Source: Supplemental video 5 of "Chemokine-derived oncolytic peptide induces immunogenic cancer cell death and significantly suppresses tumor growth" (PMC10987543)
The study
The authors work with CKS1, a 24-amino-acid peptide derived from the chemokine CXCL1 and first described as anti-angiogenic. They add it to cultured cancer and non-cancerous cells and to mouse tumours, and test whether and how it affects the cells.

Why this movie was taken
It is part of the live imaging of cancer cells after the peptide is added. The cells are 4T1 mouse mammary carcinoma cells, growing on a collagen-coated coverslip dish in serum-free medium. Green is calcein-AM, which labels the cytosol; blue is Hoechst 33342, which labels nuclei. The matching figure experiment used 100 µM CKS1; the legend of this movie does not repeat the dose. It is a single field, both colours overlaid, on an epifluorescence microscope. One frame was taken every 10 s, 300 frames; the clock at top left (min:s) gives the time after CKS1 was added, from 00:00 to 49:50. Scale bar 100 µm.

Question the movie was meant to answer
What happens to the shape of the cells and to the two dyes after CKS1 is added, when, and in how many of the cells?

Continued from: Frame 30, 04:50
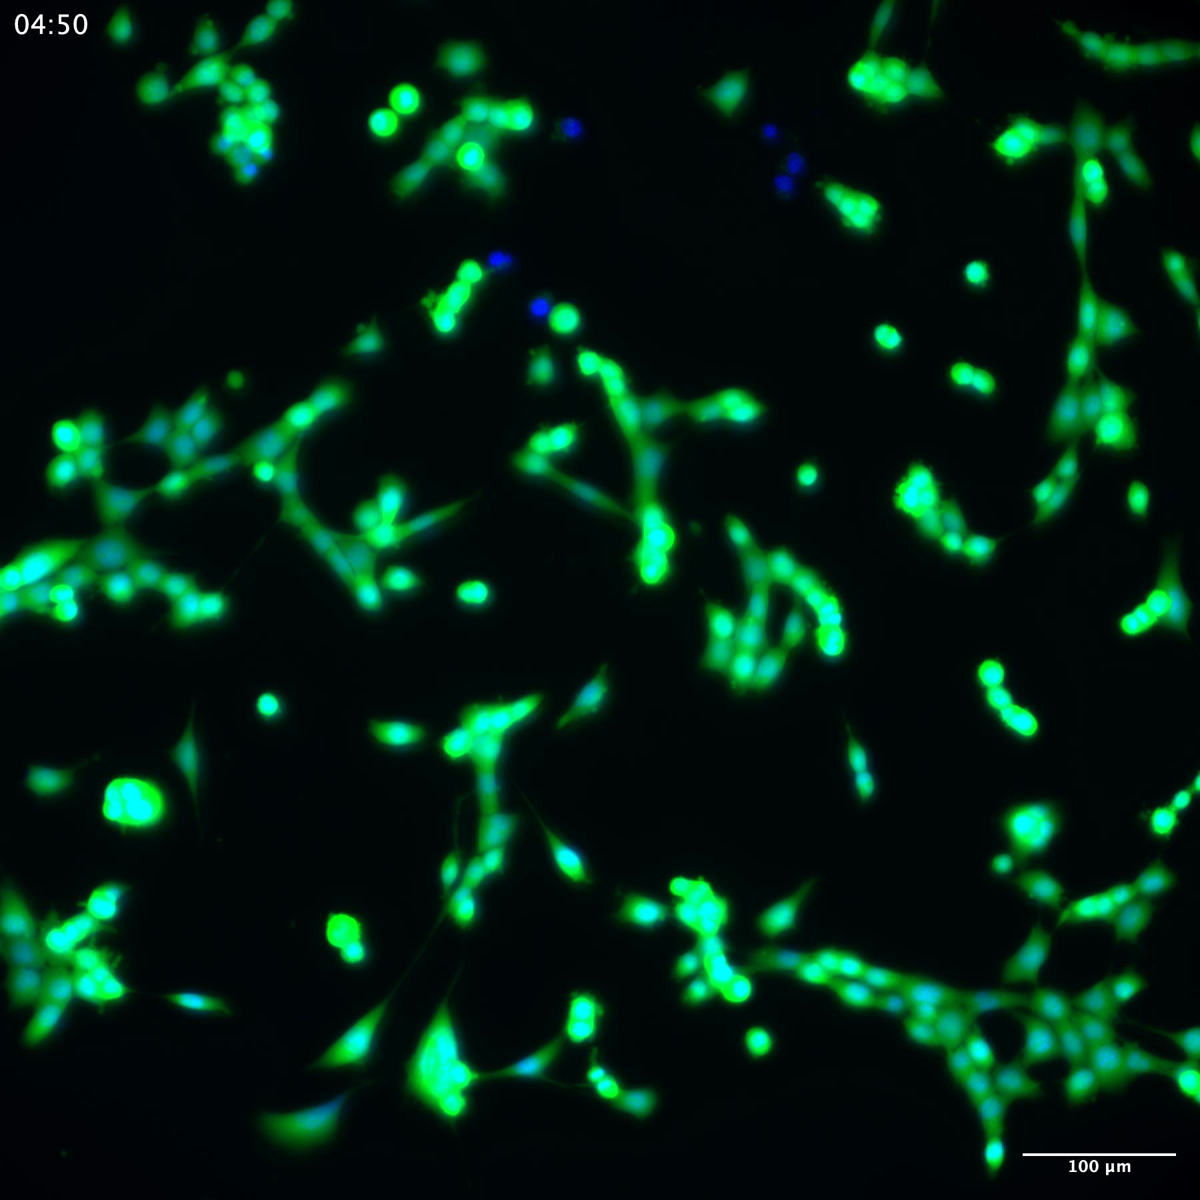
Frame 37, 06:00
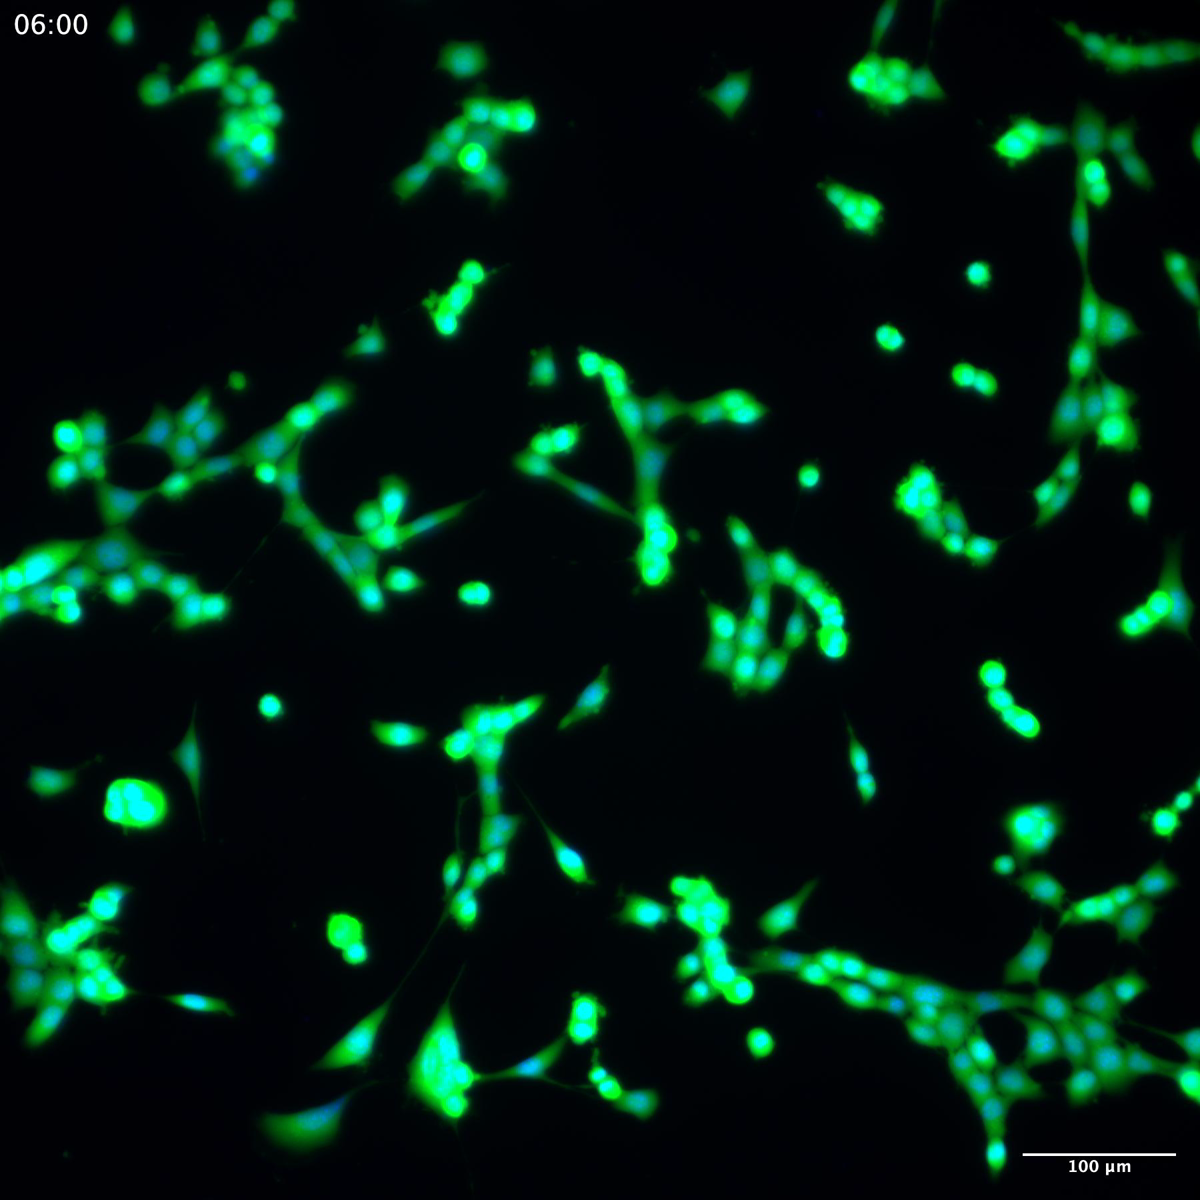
A brief surge of flow in the medium probably sweeps away the loosely held 4T1 cells, while the anchored ones stay. Between 05:20 and 05:40 all six calcein-negative nuclei leave, along with three rounded cells in the upper field that still held bright calcein. Faint, out-of-focus nuclei then pass through the field, and the clump near the upper left edge blurs and returns to focus, as if lifted briefly on a partial attachment.

The faint calcein glow of the medium falls by more than half across the whole field within the same 10 seconds, while the anchored cells keep their dye. The medium itself was therefore probably diluted or replaced, as when liquid is added or mixed in. What it contained is not shown: if it brought peptide or mixed peptide already added, effective exposure may rise from here, so later delays should be counted from the clock's zero with caution.

Most calcein-negative cells were held weakly at best. The three lost rounded cells must not be counted as deaths, since they left with calcein inside. The remaining cells, including many rounded ones, keep their calcein, processes and outlines.

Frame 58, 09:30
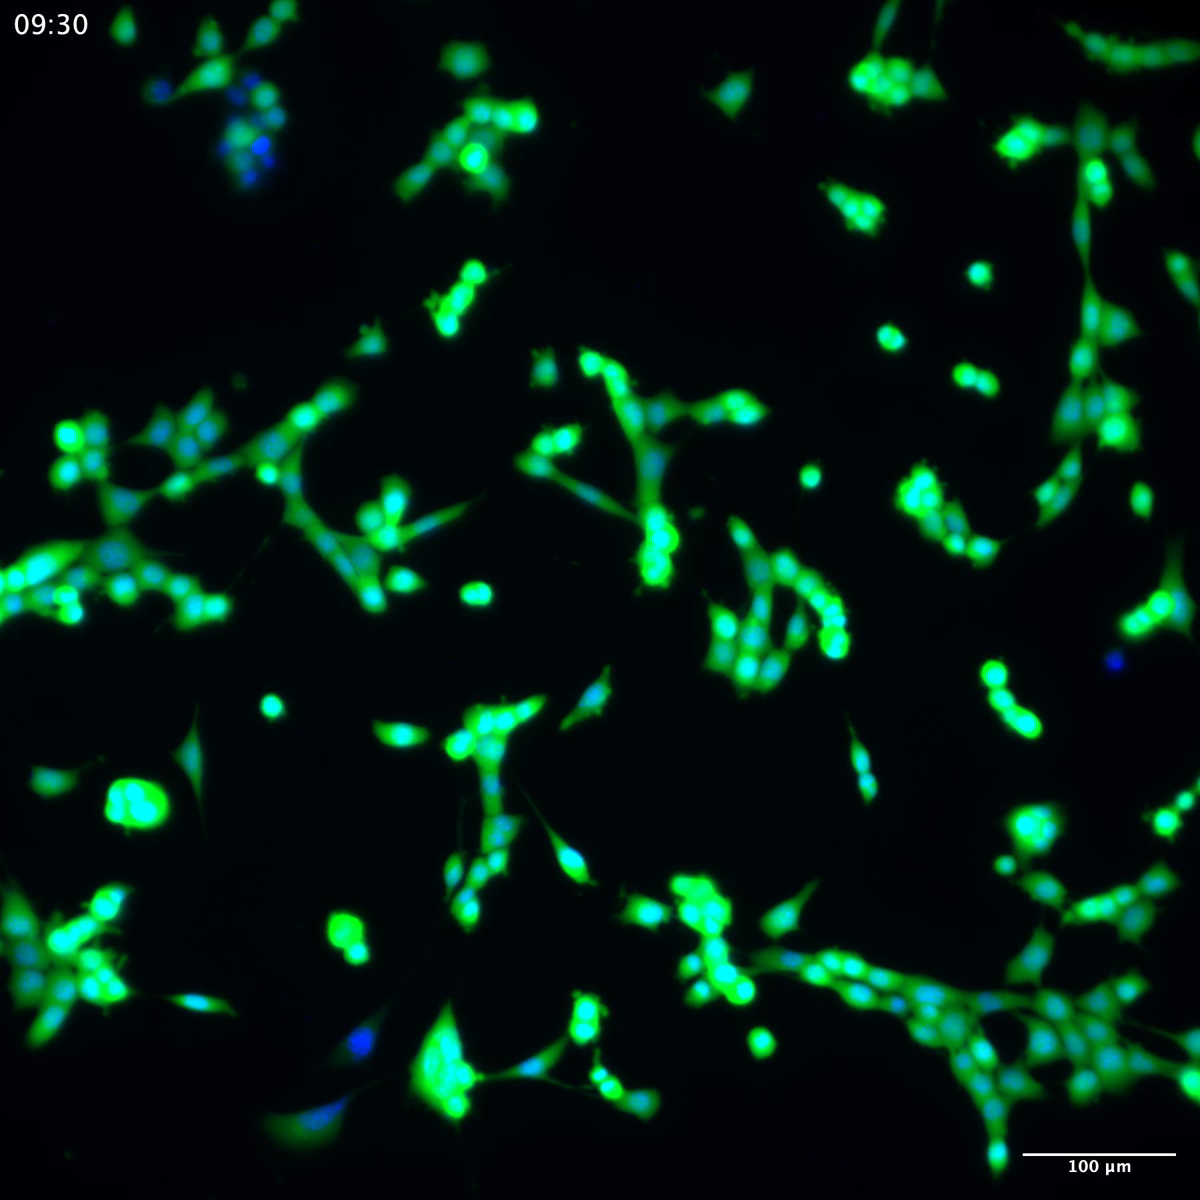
The first 4T1 cells are now losing membrane integrity in place, probably the first deaths since CKS1 was added. A spindle cell in the lower field empties most of its calcein between 06:40 and 07:20 without first rounding or visibly blebbing. Its nucleus stays put and looks stronger mainly because the overlying calcein has gone. Its long process remains as a very faint, straight line to the foot of the lower central chain, so it has lost dye rather than retracted. Adhesion outlasts the membrane seal.

In the upper-left clump, calcein fades cell by cell from about 07:00, leaving roughly seven to nine nuclei bare or nearly so by 09:30 beside neighbours that still hold dye. Some cells at the clump's lower edge held little calcein from the start, so not every bare nucleus there is a full new loss. A second attached cell, below the emptied spindle cell, has been dimming since about 08:00 and has lost roughly half its signal.

Abrupt loss in single cells suits a membrane breach rather than bleaching. CKS1 may cause it, but the clump was shaken by the surge, so mechanical injury remains possible there; the anchored spindle cell is harder to explain that way. The bare nucleus near the right edge drifted in and does not count. Most of the other cells remain sealed and unchanged in shape.

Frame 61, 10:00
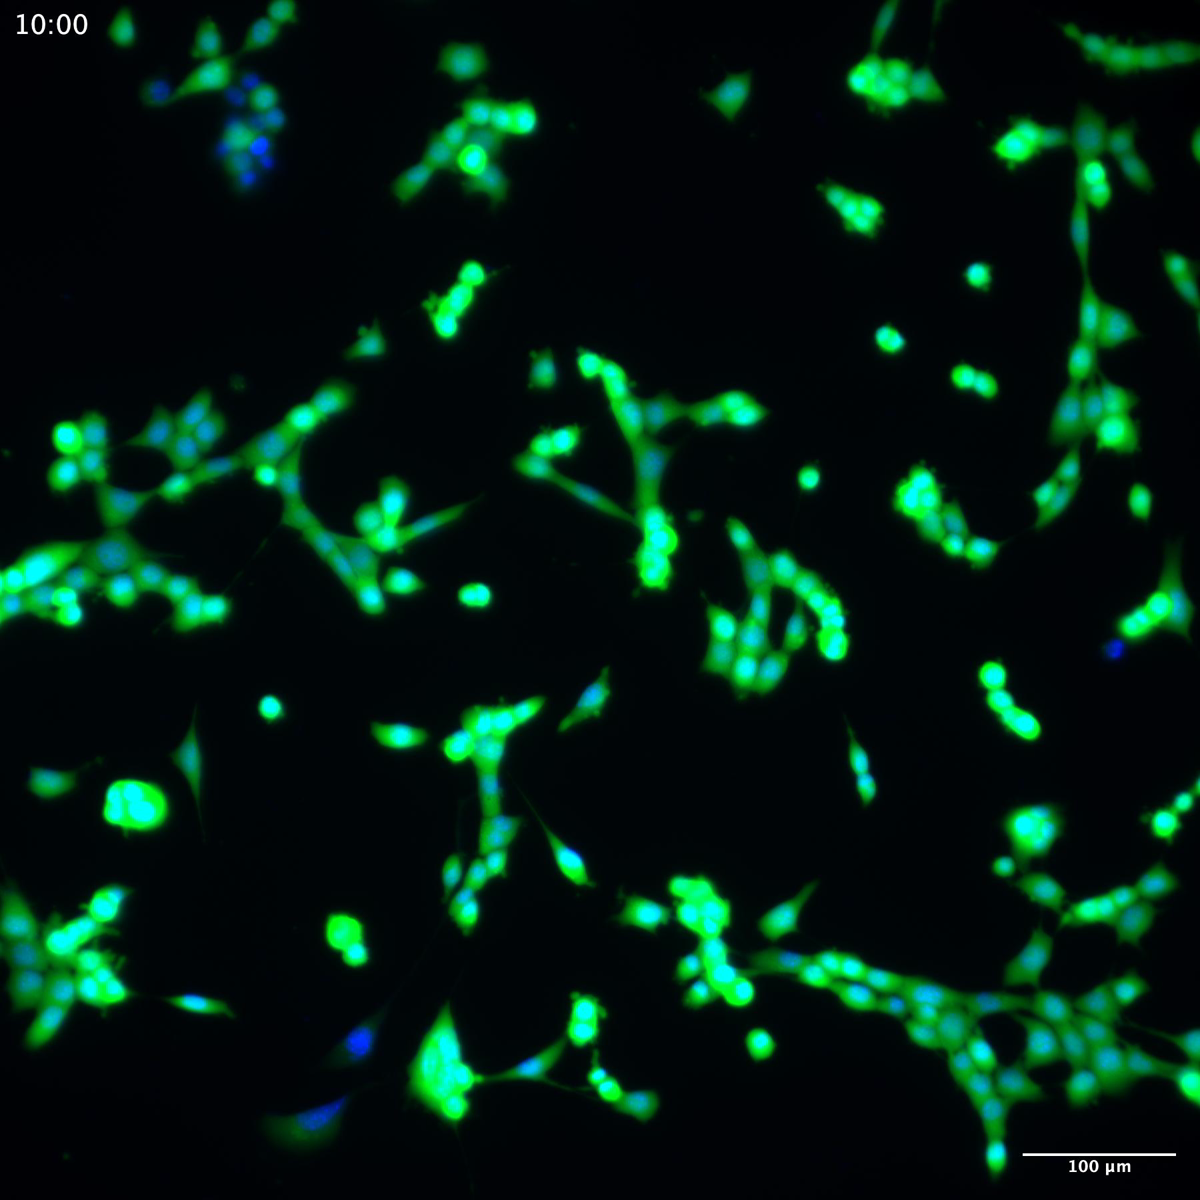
A second anchored 4T1 cell in the lower field is leaking calcein, close to the spindle cell that emptied earlier. It was already dim at 09:30, and its remaining cytosolic signal fades further by 10:00 while its nucleus stays in place and stands out more. The faint outline remains spread and tapered, with no visible rounding or blebs, so membrane integrity seems to be failing before adhesion does. The slower loss may mean a smaller or partly resealing lesion. A second leak in an attached cell makes injury by the surge a little less likely and a CKS1 effect more plausible, though two neighbours could share a local cause.

The upper-left clump still mixes bare nuclei with cells holding dye, perhaps fading slightly. The loose nucleus near the right edge drifts about 8 µm, passively. A cell at the foot of the lower central chain now carries a small dye-filled knob, a likely first bleb on a sealed cell. Nearly all the other cells keep their calcein, processes and outlines, so the response remains confined to few cells.

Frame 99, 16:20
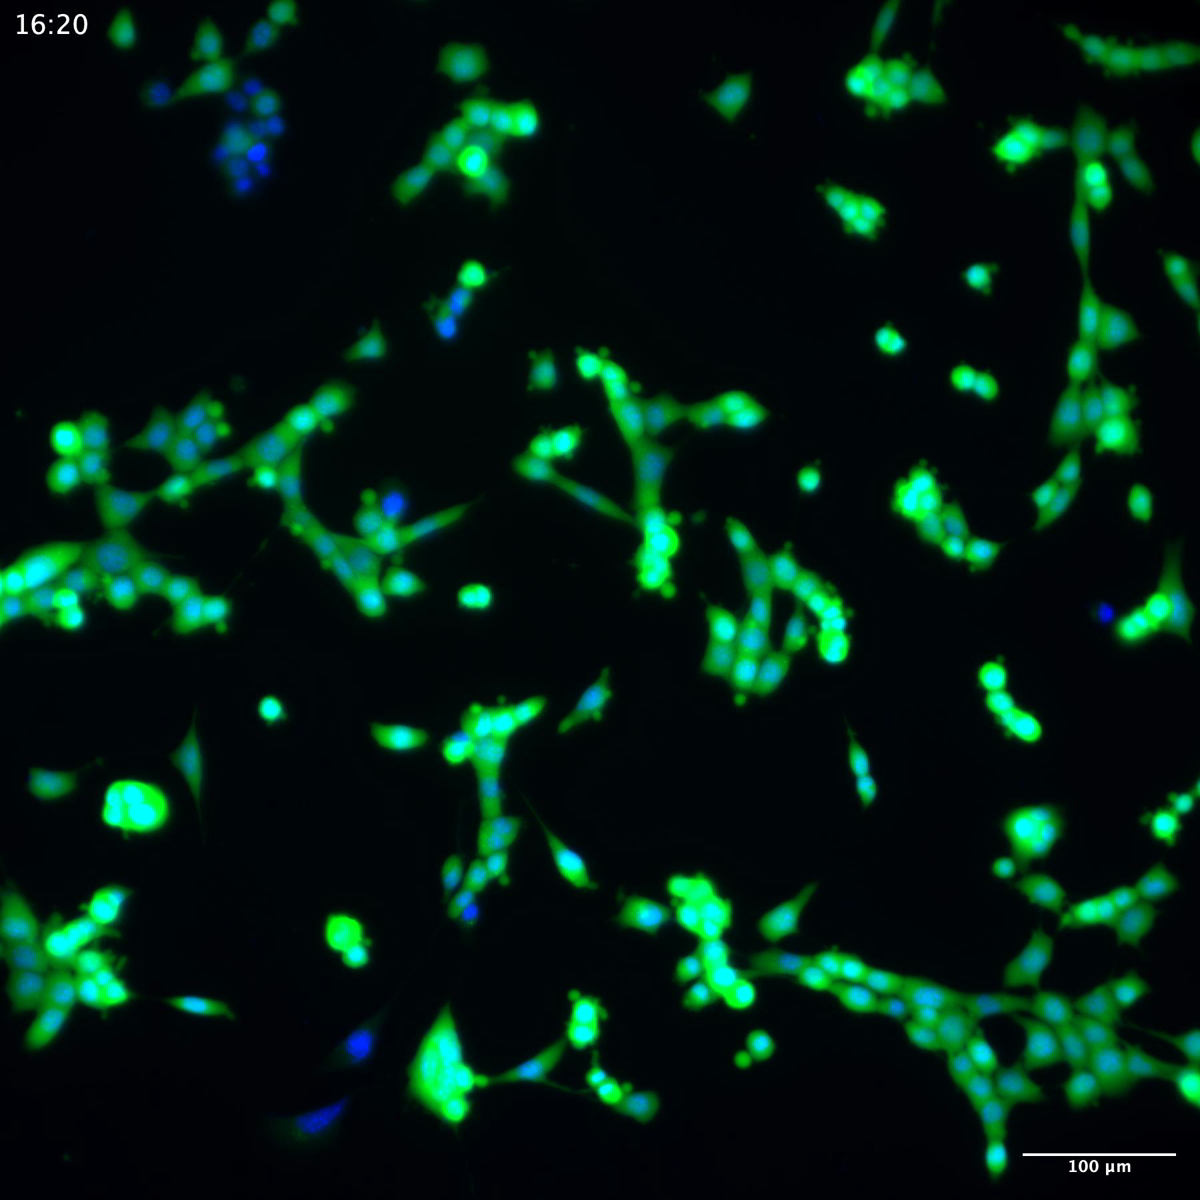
The response is spreading, and many 4T1 cells that still hold calcein now bulge at the surface. Small round blebs appear on rounded cells, along the chains and at cluster edges. The earliest clear one, at the foot of the lower central chain, grows from a small knob at 10:00 to about 9 µm wide by 15:20; another is on an isolated round cell by about 12:00, and most become obvious after 15:00. They contain calcein, so cytosol has pushed into them while the membrane stays closed. Probably the membrane is peeling from a weakened cortex, or water is entering cells with disturbed ion balance.

At least four more attached cells lose most of their calcein: one in the left-central cluster by 15:20, two of a rounded trio between 15:20 and 16:20, and the blebbed cell at the foot of the chain. In that last cell, bleb and body dim together over about a minute, which suggests one continuous cytosol draining. Their nuclei stay put and unfragmented, suiting membrane rupture better than late apoptosis. The slowly leaking lower cell also finishes emptying.

Cells that are still sealed have dimmed by only about a tenth since 06:00, through bleaching, slow leak or dilution by swelling, so these losses are individual breaches. Scattered deaths and blebs minutes after the surge favour CKS1 over mechanical injury, though there is no untreated control here. Most cells remain sealed, and many processes persist.

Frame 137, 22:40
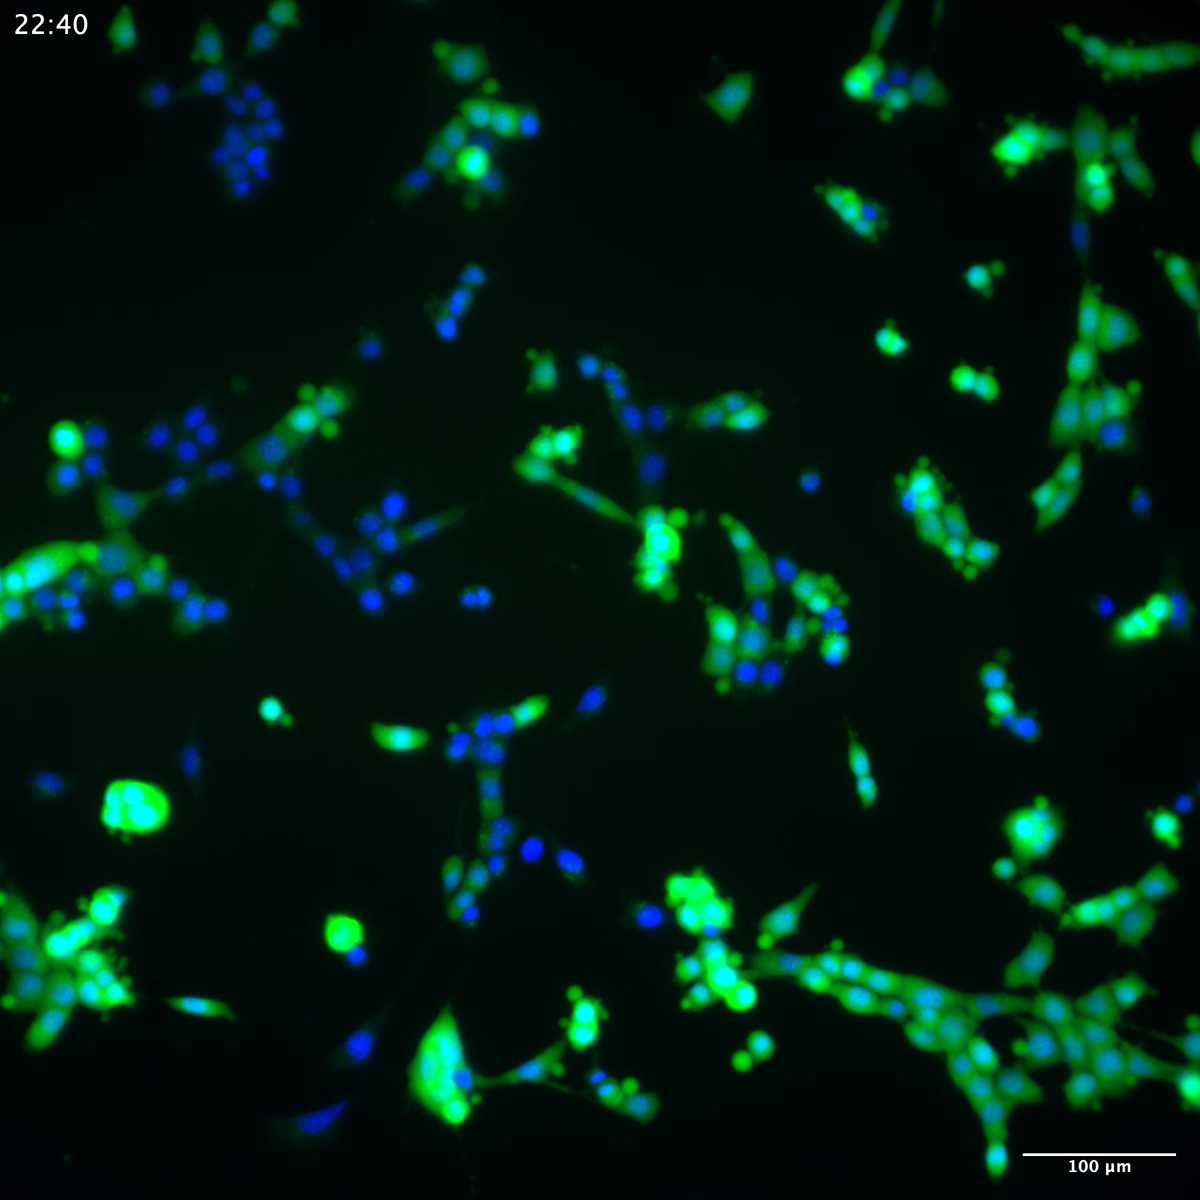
CKS1-treated 4T1 cells are now losing membrane integrity in large numbers. Bare nuclei rise from about 20 to roughly 95, about a third of the field. A typical cell empties in about a minute, but at its own time: one of a rounded pair is dark by 20:00, its partner by 21:40. In the left-central arc the losses run from the lower end by 18:00–19:30 up the chain by 21:40, perhaps through shared exposure or a signal between neighbours.

Blebs on sealed survivors swell into balloons up to about 10 µm wide, and the blebbed upper central chain then begins to empty, suggesting swelling leads to rupture. Several spindle cells empty with few or no blebs. Nuclei stay whole and in place, favouring lytic death over late apoptosis. The medium's glow more than doubles, fitting released calcein rather than bleaching.

The lower-right cord remains mostly sealed and smooth, so susceptibility varies. One bare nucleus beside the lower central chain settled from the medium and does not count.

